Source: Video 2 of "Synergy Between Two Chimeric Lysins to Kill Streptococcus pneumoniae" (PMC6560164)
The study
The authors test two chimeric enzymes directed at Streptococcus pneumoniae (pneumococcus), alone and combined. Each cuts a different bond in bacterial peptidoglycan: Cpl-711 is a lysozyme, PL3 an amidase. Tests use purified cell walls, cultures, biofilms and infected zebrafish.

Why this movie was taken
It shows a mixture of two species, pneumococcus (strain P042, lacking the autolysins LytA and LytC, according to the methods; the results text says R6) and Staphylococcus aureus CECT 86, mixed at equal optical density. Exponential-phase cells were washed, resuspended in distilled water and air-dried on a slide. Then 5 µl containing both enzymes, each at 10× its minimal inhibitory concentration, was added. A companion movie shows pneumococcus alone. Single light-microscope view, 100× oil objective, filmed by phone through the ocular lens; no stain or fluorescent marker is mentioned. No labels, clock or scale bar in the frames shown. Recording began immediately after enzyme addition and is shown in real time; the frame rate is not given.

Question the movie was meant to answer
What happens to the cells of each species after the enzyme mixture is added, and how soon?

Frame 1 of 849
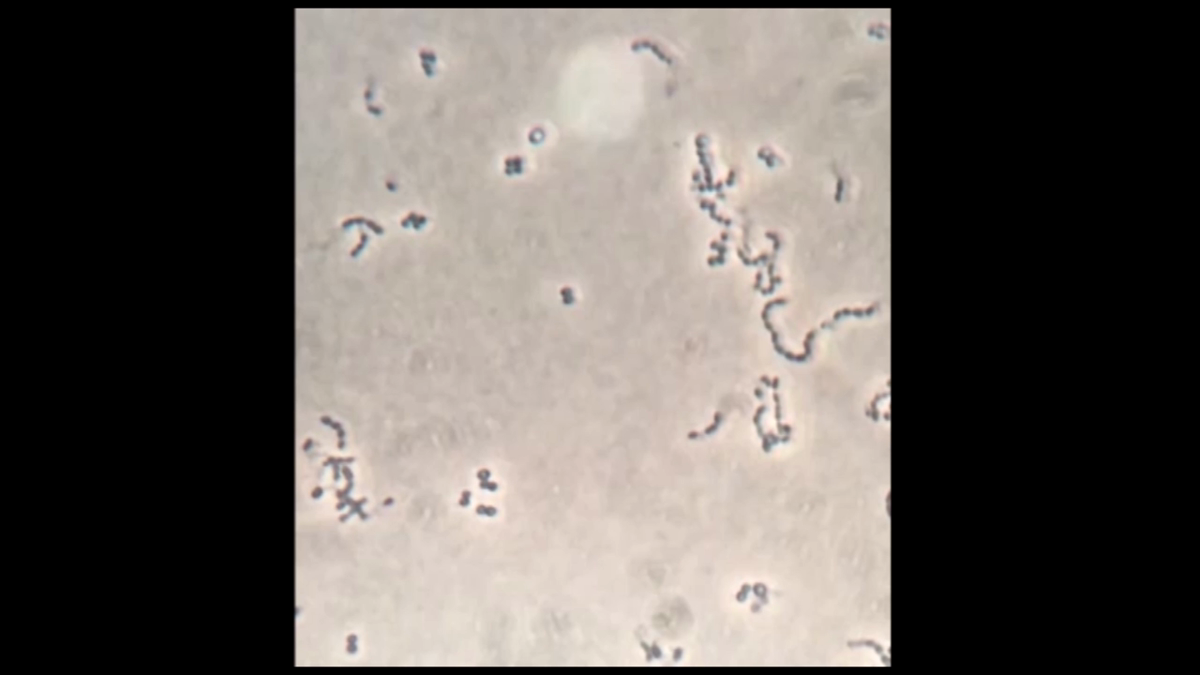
Two Gram-positive cocci share this slide, each held against turgor by a peptidoglycan wall. Without a species marker, shape is the guide: the curved chains are most likely pneumococcus, which divides in one plane and stays linked until LytB separates the daughters (PMC4633669). The compact pairs, tetrads and small clusters are probably *S. aureus*, which divides in alternating planes; the companion movie of pneumococcus alone opens with chains, tangles and short pairs but no isolated tetrads. Short pairs therefore remain ambiguous.

Cpl-711 cuts the glycan strands and PL3 the bond joining them to the stem peptides, so together they should dismantle the mesh until turgor bursts the membrane. From other work, both enzymes dock on choline in pneumococcal teichoic acids, and *S. aureus* walls lack choline. The staphylococci therefore serve as an internal test of selectivity, and the absence of LytA and LytC means these two autolysins cannot account for any lysis.

Most cells of both shapes still hold their contents, appearing dense and dark against the medium. A few chains, however, have pale members or faint tails, including a pale link in the long S-shaped chain. These may be cells already emptied by the enzymes or damaged by drying in distilled water, or segments lifted out of focus; one frame cannot tell.

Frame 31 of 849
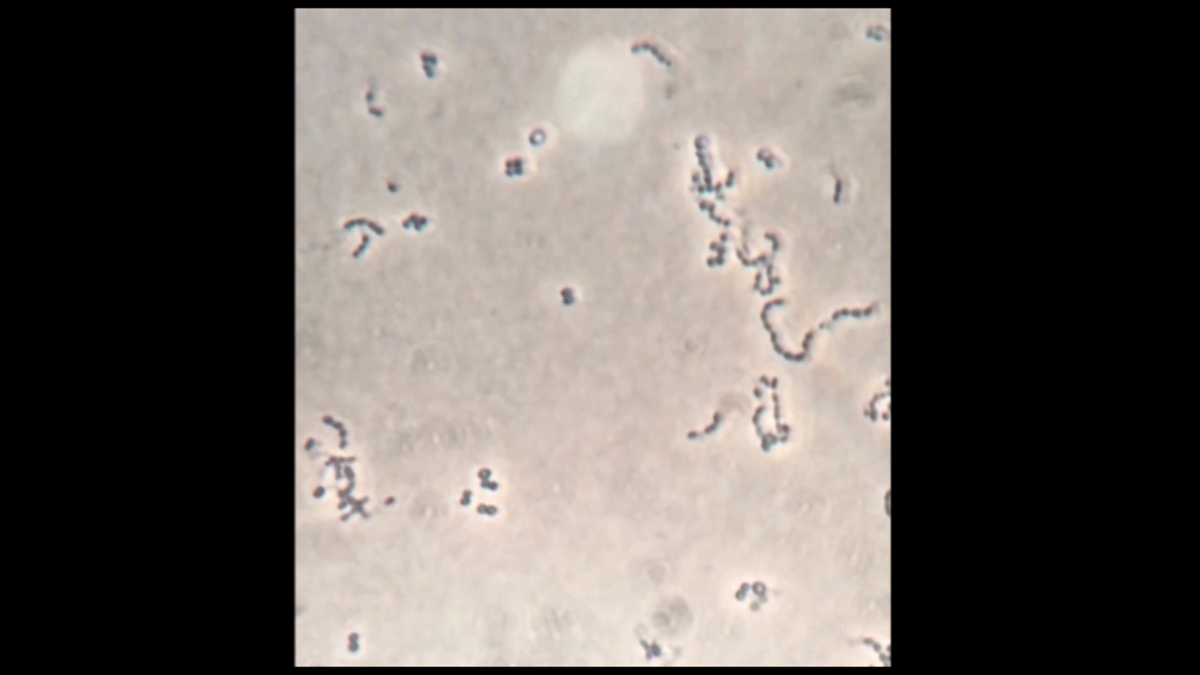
Lysis has begun in a few scattered cells, while most of both populations still keep their walls and contents. Beside the small crossed cluster near the lower edge, a dense coccus abruptly loses its contents near frame 17, dropping by about half within some four frames and then fading to a faint trace in the same place. A remnant that stays put means the cell emptied rather than floated off: its wall probably failed locally and cytoplasm escaped, removing the density that makes a cell dark. The free end of the chain at the lower right corner, already pale at the start, fades further, and the tip of one crossed arm in the large left-hand tangle begins to pale. Neighbouring cells stay sharp and dark, so defocus is a poor explanation.

The long S-shaped chain and the compact tetrads and pairs are unchanged. The pale link in that chain has not changed either, so it was probably damaged or out of focus from the start. Such unevenness would fit cells differing in enzyme exposure or wall state, but it is too early to judge selectivity.

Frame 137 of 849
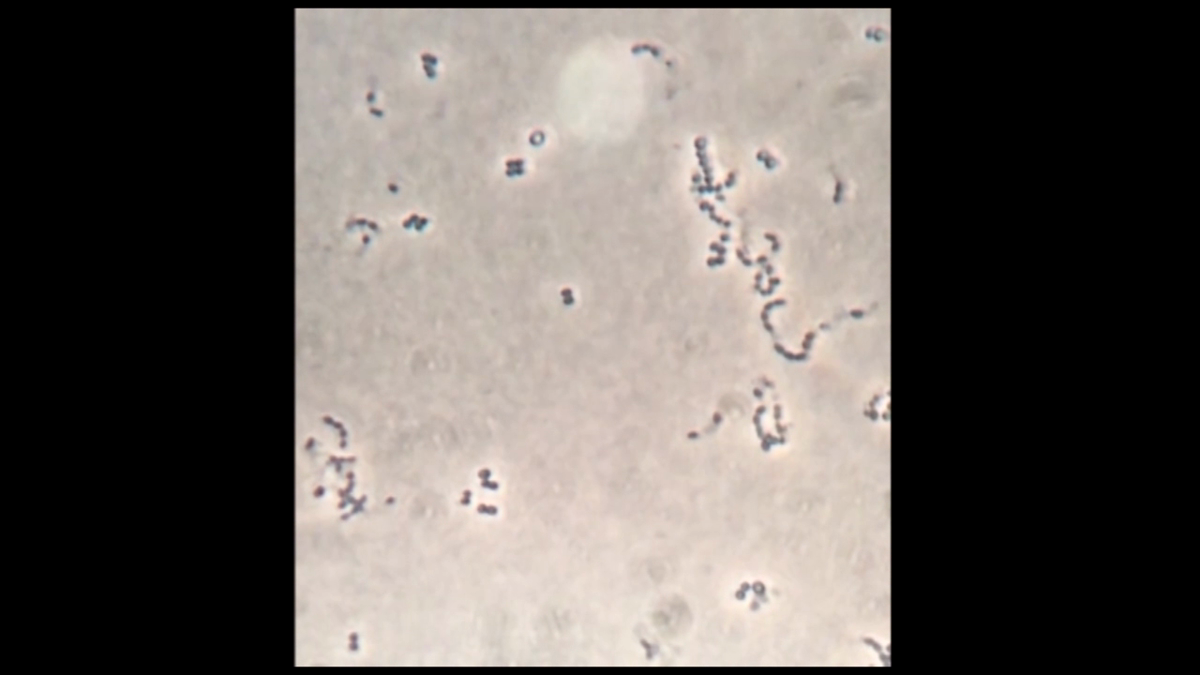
Lysis is now clear, and so far it is striking the chains, the presumed pneumococci, one cell or short run at a time. In the outer arm of the S-shaped chain, several cells lose density in quick succession, leaving faint remnants and one dark segment near the tip. During the same early stretch, the straight side of the looped chain, the top chain and the short arm under the arched chain at the left each lose cells. Later, a gap opens in the curved body of the S-shaped chain, and a middle cell of the short chain beside the loop pales.

Dark survivors flank the emptied cells because each coccus has its own membrane: chain mates share wall links, not cytoplasm. Each cell probably bursts when its own cut wall can no longer bear turgor. The remnants hold position, so these cells emptied rather than floated away. The pale link noted earlier now resembles them, making prior lysis more plausible than defocus.

The tetrads and compact clusters, probably *S. aureus*, remain dense, arguing against damage that empties every cell and supporting selectivity. Osmotic fragility peculiar to pneumococcus is not excluded, because nothing here shows these chains without enzyme.

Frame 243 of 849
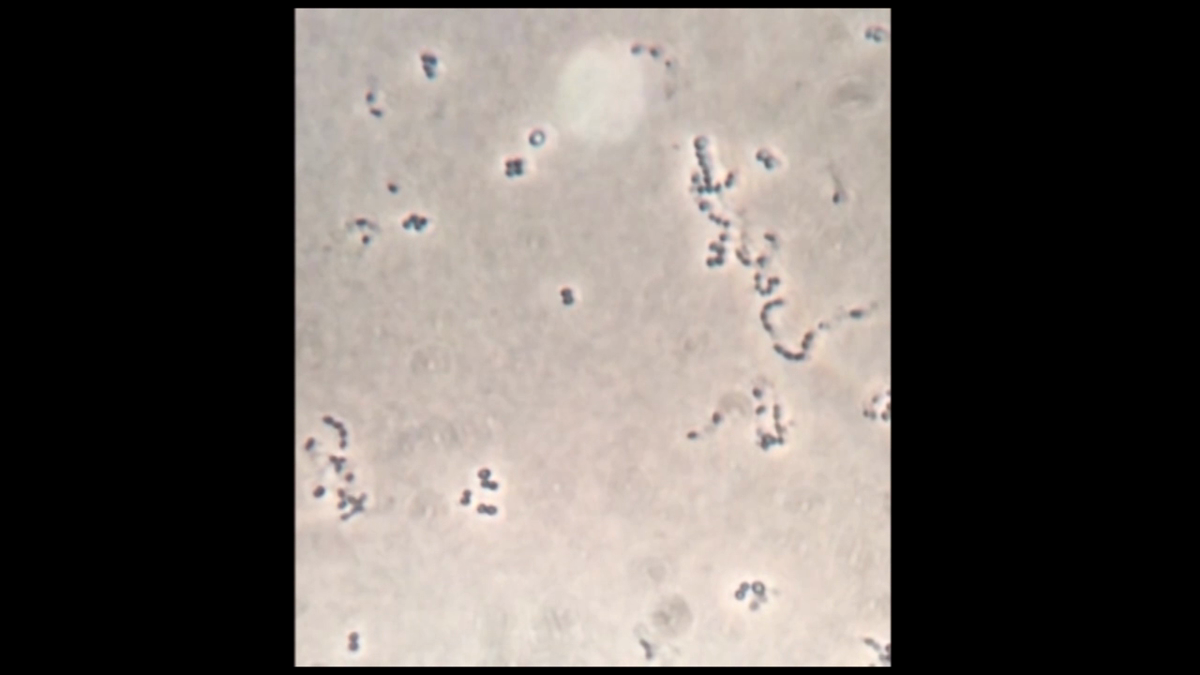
Lysis is spreading through chains that were largely intact, still as scattered single-cell failures rather than a front. The left arm of the looped chain breaks up first. Later the short chain at the right edge drops to one dense end cell with a pale tail, and the small hook above the S-shaped chain loses most of its cells. The top chain and the left-hand tangle also thin out. Each loss is abrupt compared with the wait before it, suggesting that cuts accumulate silently until the wall can no longer hold turgor.

Pale threads remain in places, so emptying probably needs only a local breach, not complete wall digestion. The S-shaped chain barely changes after its early losses, so survivors probably differ in enzyme exposure, wall thickness or division stage. A lone coccus beside the left tangle also fades to a faint disc in place, which is lysis rather than detachment and suggests it was a pneumococcus.

The tetrads and compact clusters, presumably *S. aureus*, stay dense in the same fluid, strengthening the case for selectivity.

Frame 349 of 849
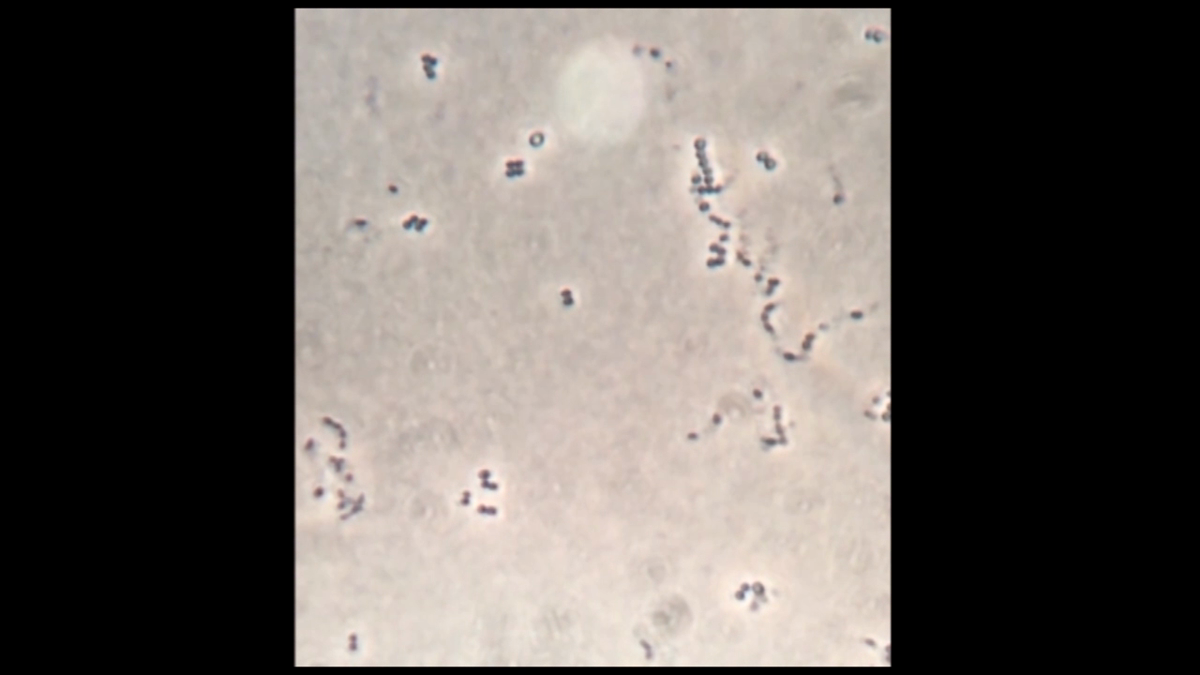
Lysis is now reaching cells that outlasted the first losses, so many survivors were delayed rather than resistant. The S-shaped chain, which had seemed stable, loses cells again: the free end of its upper curve pales early, and the lower bend then shortens stepwise to one small dense remnant with a short segment still dense beside it. The chain at the lower right corner collapses early to a single dense cell. Just above the S-shaped chain, two cocci beside the mixed aggregate and part of the small ring below them fade in the first half of the interval; later a side arm higher up pales to a thread, and one cell of the looped chain empties.

The loose pair at the upper left fades to a smear, one member well before the other, probably marking it as pneumococcus and showing that pair shape alone does not identify *S. aureus*. Its loss also shows that long-chain membership is not required for lysis.

Within the aggregate, dense rounded cells persist close to emptied ones. They may be staphylococci whose walls the enzymes bind poorly, or slower pneumococci. The isolated tetrads and compact clusters still hold their contents, so selectivity remains the best reading.

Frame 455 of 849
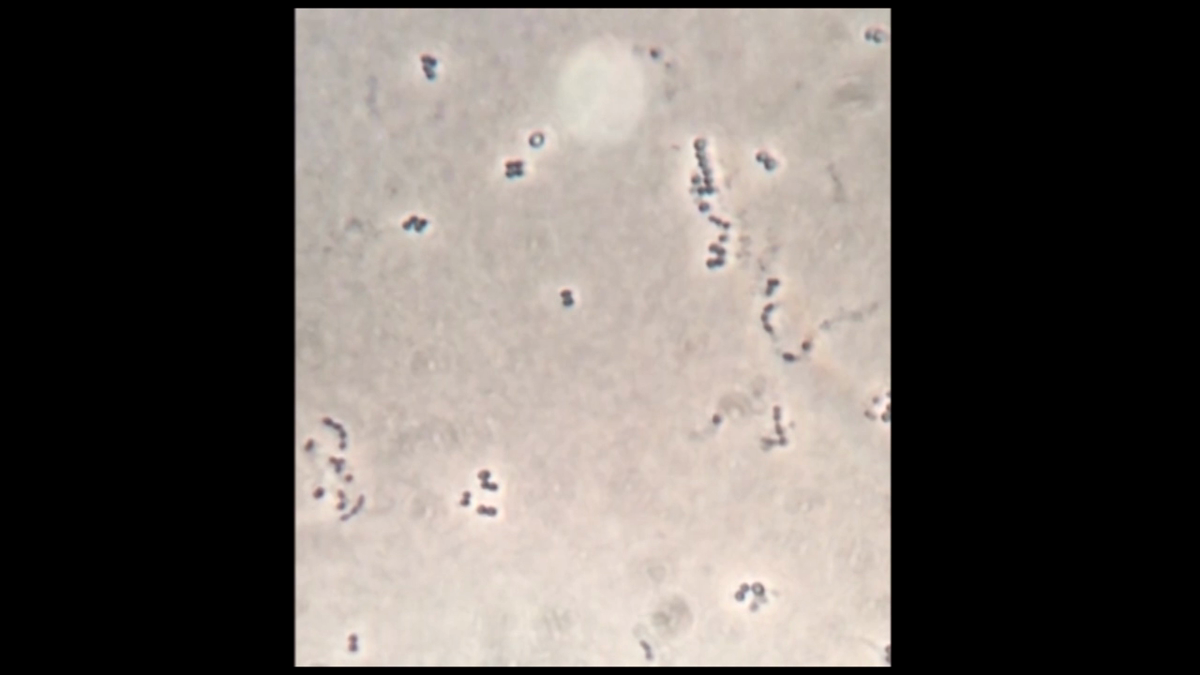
The enzymes are now taking the last dense cells of chains already mostly emptied, turning whole runs into ghosts. The dark segment near the tip of the S-shaped chain, intact since the early losses, fails only at the end of the interval, within a few frames. The end cell of the short right-edge chain had emptied earlier, leaving a thread. Such long survival followed by sudden loss fits a wall threshold: Cpl-711 and PL3 probably keep cutting an outwardly normal cell until turgor tears what remains.

The short side chain below the mixed aggregate empties stepwise, two looped-chain cells are lost in turn, and the left tangle loses a crossing arm. At upper left, a lone coccus and a neighbouring short remnant fade in place, so they too were probably pneumococci.

The tetrads and compact clusters, probably *S. aureus*, remain dense beside these ghosts. Some chain segments also persist, so pneumococcal killing is incomplete.

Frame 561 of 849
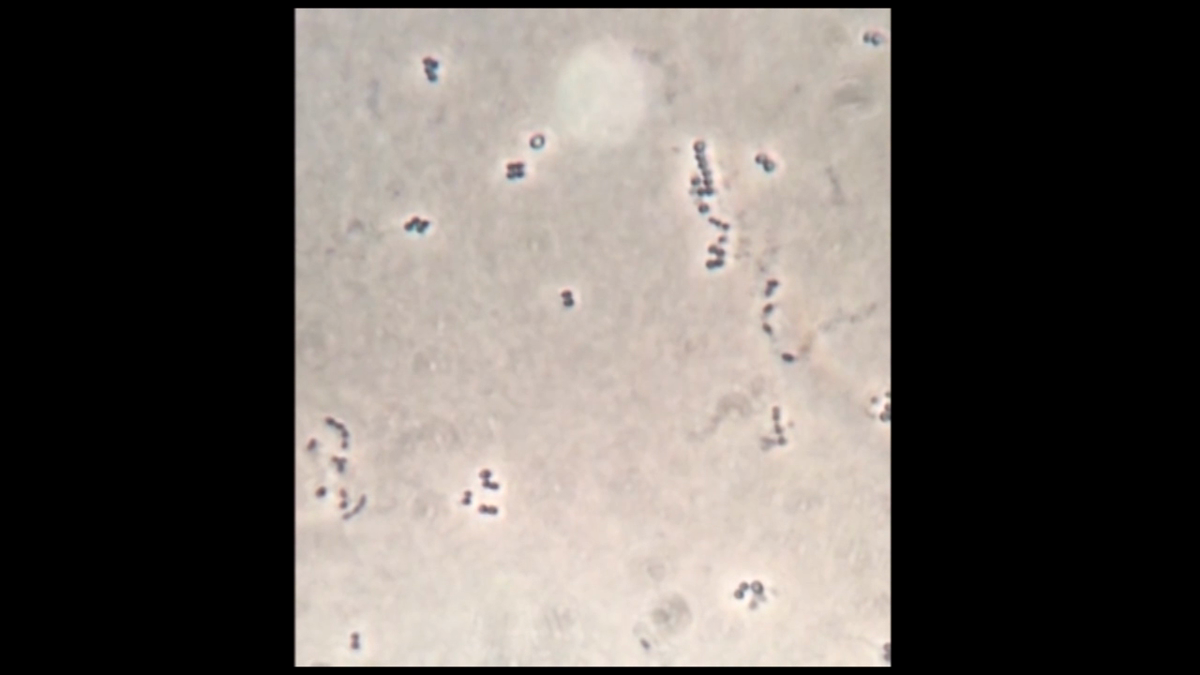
The remaining pneumococci are now failing mostly as single cells, and several chains are down to their last intact member or to none. The isolated dense cell beside the looped ghost is among the first to empty. In the S-shaped chain, one of the two cells at the lower bend fades gradually from about frame 480; before it has finished, a middle cell of the curved segment drops sharply near frame 500, splitting that segment in two. Chain mates therefore differ in how fast they empty as well as when, perhaps because the breach is small in one and large in the other. The last dense cell of the top chain holds until close to the end before vanishing. The short chain at the lower edge shrinks to one small remnant, and the left tangle loses at least one coccus.

Losses are scattered and neither early nor late survivors are grouped, which still fits each wall reaching its own breaking point. Losses now look sparser, probably because few susceptible cells remain, though enzyme depletion cannot be excluded.

The mixed aggregate barely changes, so many of its dense cells are probably staphylococci. The tetrads and compact clusters also stay dense, extending the contrast between species.

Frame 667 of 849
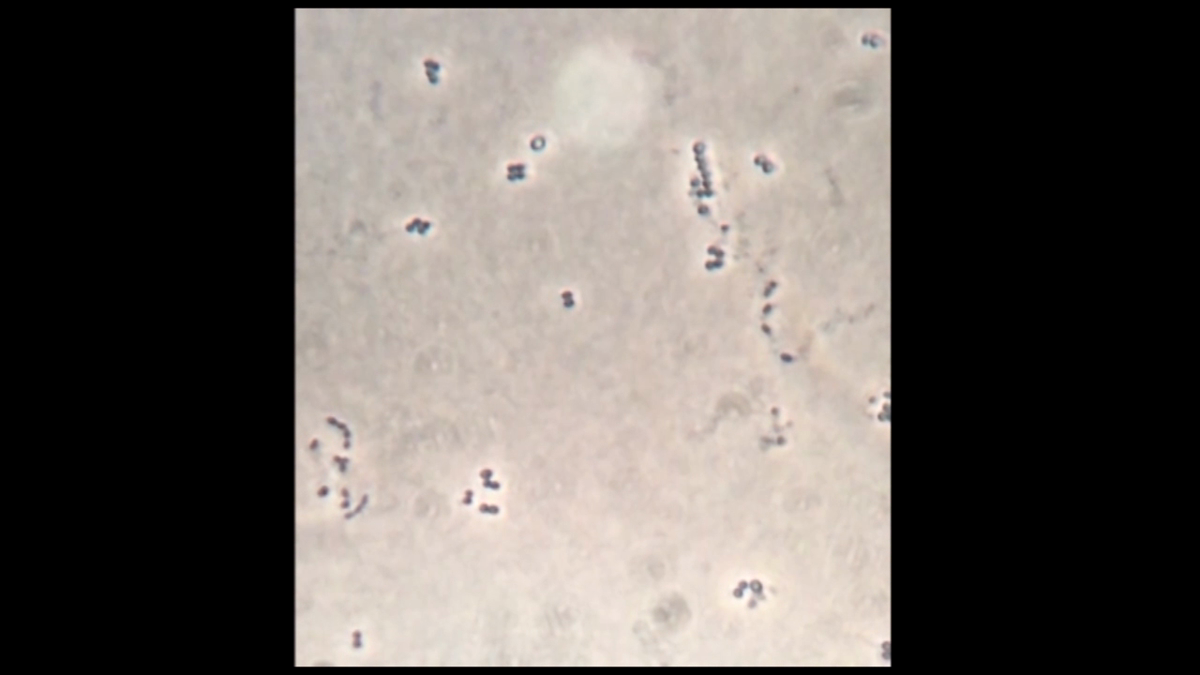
Pneumococci are still lysing, including within the mixed aggregate, where the dense cells bridging its two compact groups now give way. A small coccus beside the lower group disappears first, near frame 590, leaving a faint trace. The short linking chain above it holds for another 30 frames, then loses all but its end cell within about a dozen, leaving a thin thread that is probably residual wall. Some long-lasting aggregate cells were therefore probably slow pneumococci. The compact groups either side stay dense, so susceptibility differs between cells only micrometres apart in the same fluid, making uneven enzyme access a weaker explanation.

The last remnant of the lower-edge chain vanishes early, by lysis or detachment. The small ring remnant just above the S-shaped chain loses a cell and is left as a dense pair. In the second half, the small branched group below the S-shaped chain loses density in its upper arm. The S-shaped chain keeps its three dense segments and the left tangle most of its dense cells, so killing remains incomplete. The isolated tetrads and clusters, probably *S. aureus*, show no visible lysis.

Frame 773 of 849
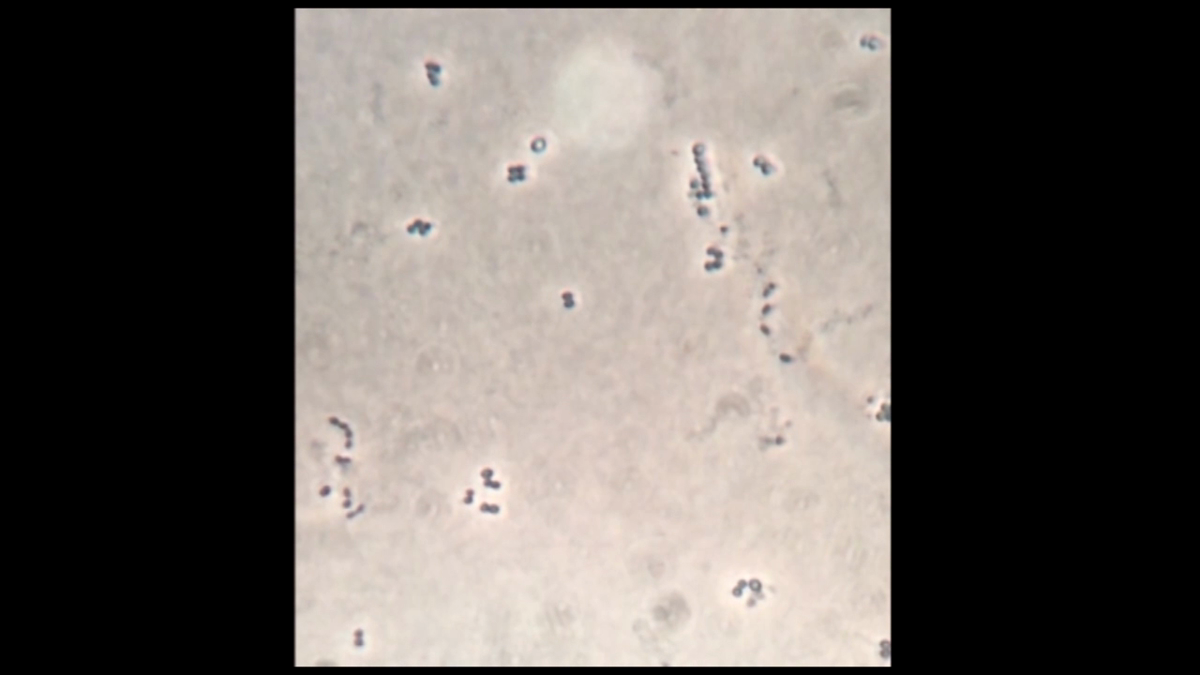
Lysis continues at a low rate, now mostly in the left-hand tangle, where cells that had survived most of the exposure are reaching wall failure. The dense coccus at the tangle's outer edge fades to a pale trace, the lower straight chain shortens from its upper end, and just before the interval closes the small central group loses part of its mass. Below the S-shaped chain, the branched group loses its dense upper cell, leaving mainly its lower cells. The pale remnants are most simply emptied pneumococci, although detachment could explain the shortened chain.

The three dense segments of the S-shaped chain and the dense pair left from the small ring just above it do not visibly change, nor does the end cell of the aggregate's linking chain, still attached by its thread. Losses in one place and stability in another fit cells with different wall-failure times; these survivors could be delayed or tolerant.

The isolated tetrads and compact clusters, presumably *S. aureus*, keep their density, so continued exposure still separates the species without completing pneumococcal killing.

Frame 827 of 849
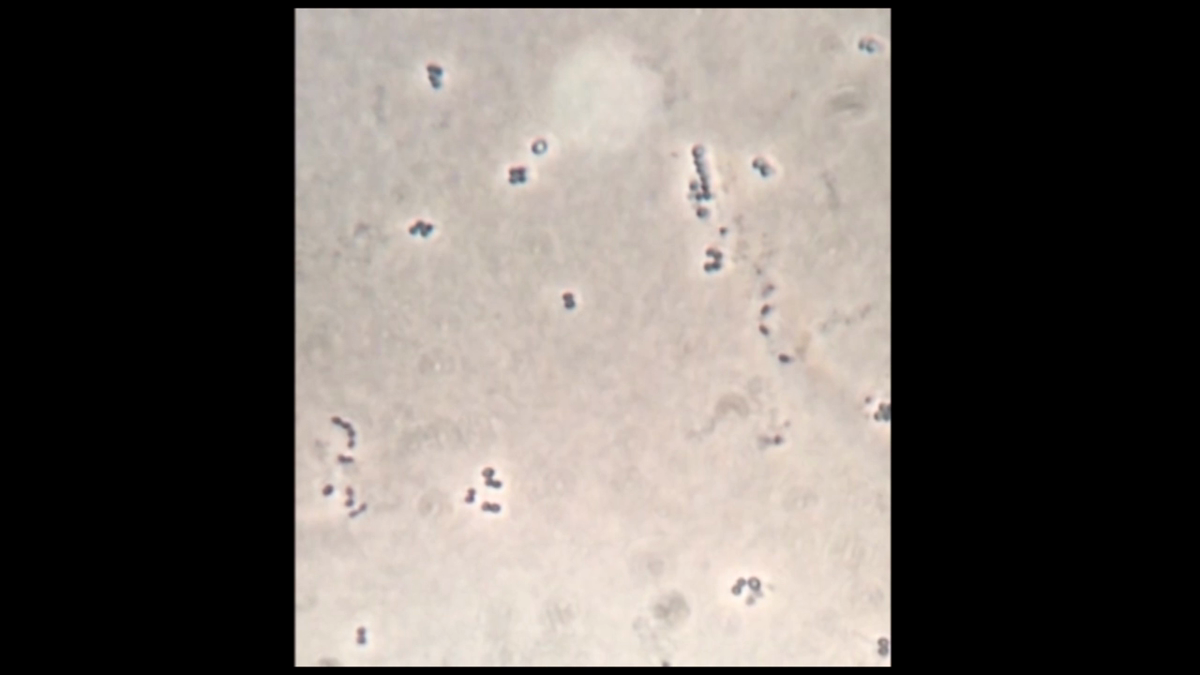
Lysis has slowed to a trickle, but the enzymes are still reaching wall failure in long survivors. The dense pair left from the small ring just above the S-shaped chain now empties one member at a time: the lower cell pales around frames 787 to 799 while its partner stays dark, and the partner begins to fade some 25 frames later. Both had looked unchanged through the previous interval, so they were delayed rather than resistant, and even adjoining cells keep separate failure times. The fading is most simply cytoplasm escaping through a breached wall, because the S-shaped-chain segments just below stay dark and in focus.

Those three segments, the left-hand tangle and the end cell of the aggregate's linking chain show no clear change. They may still be accumulating cuts, or may be less susceptible; falling enzyme activity could also contribute to the slow pace.

The isolated tetrads and compact clusters, presumably *S. aureus*, remain dense. The two species stay separated by outcome, with a few probable pneumococci still intact near the end of the recording.

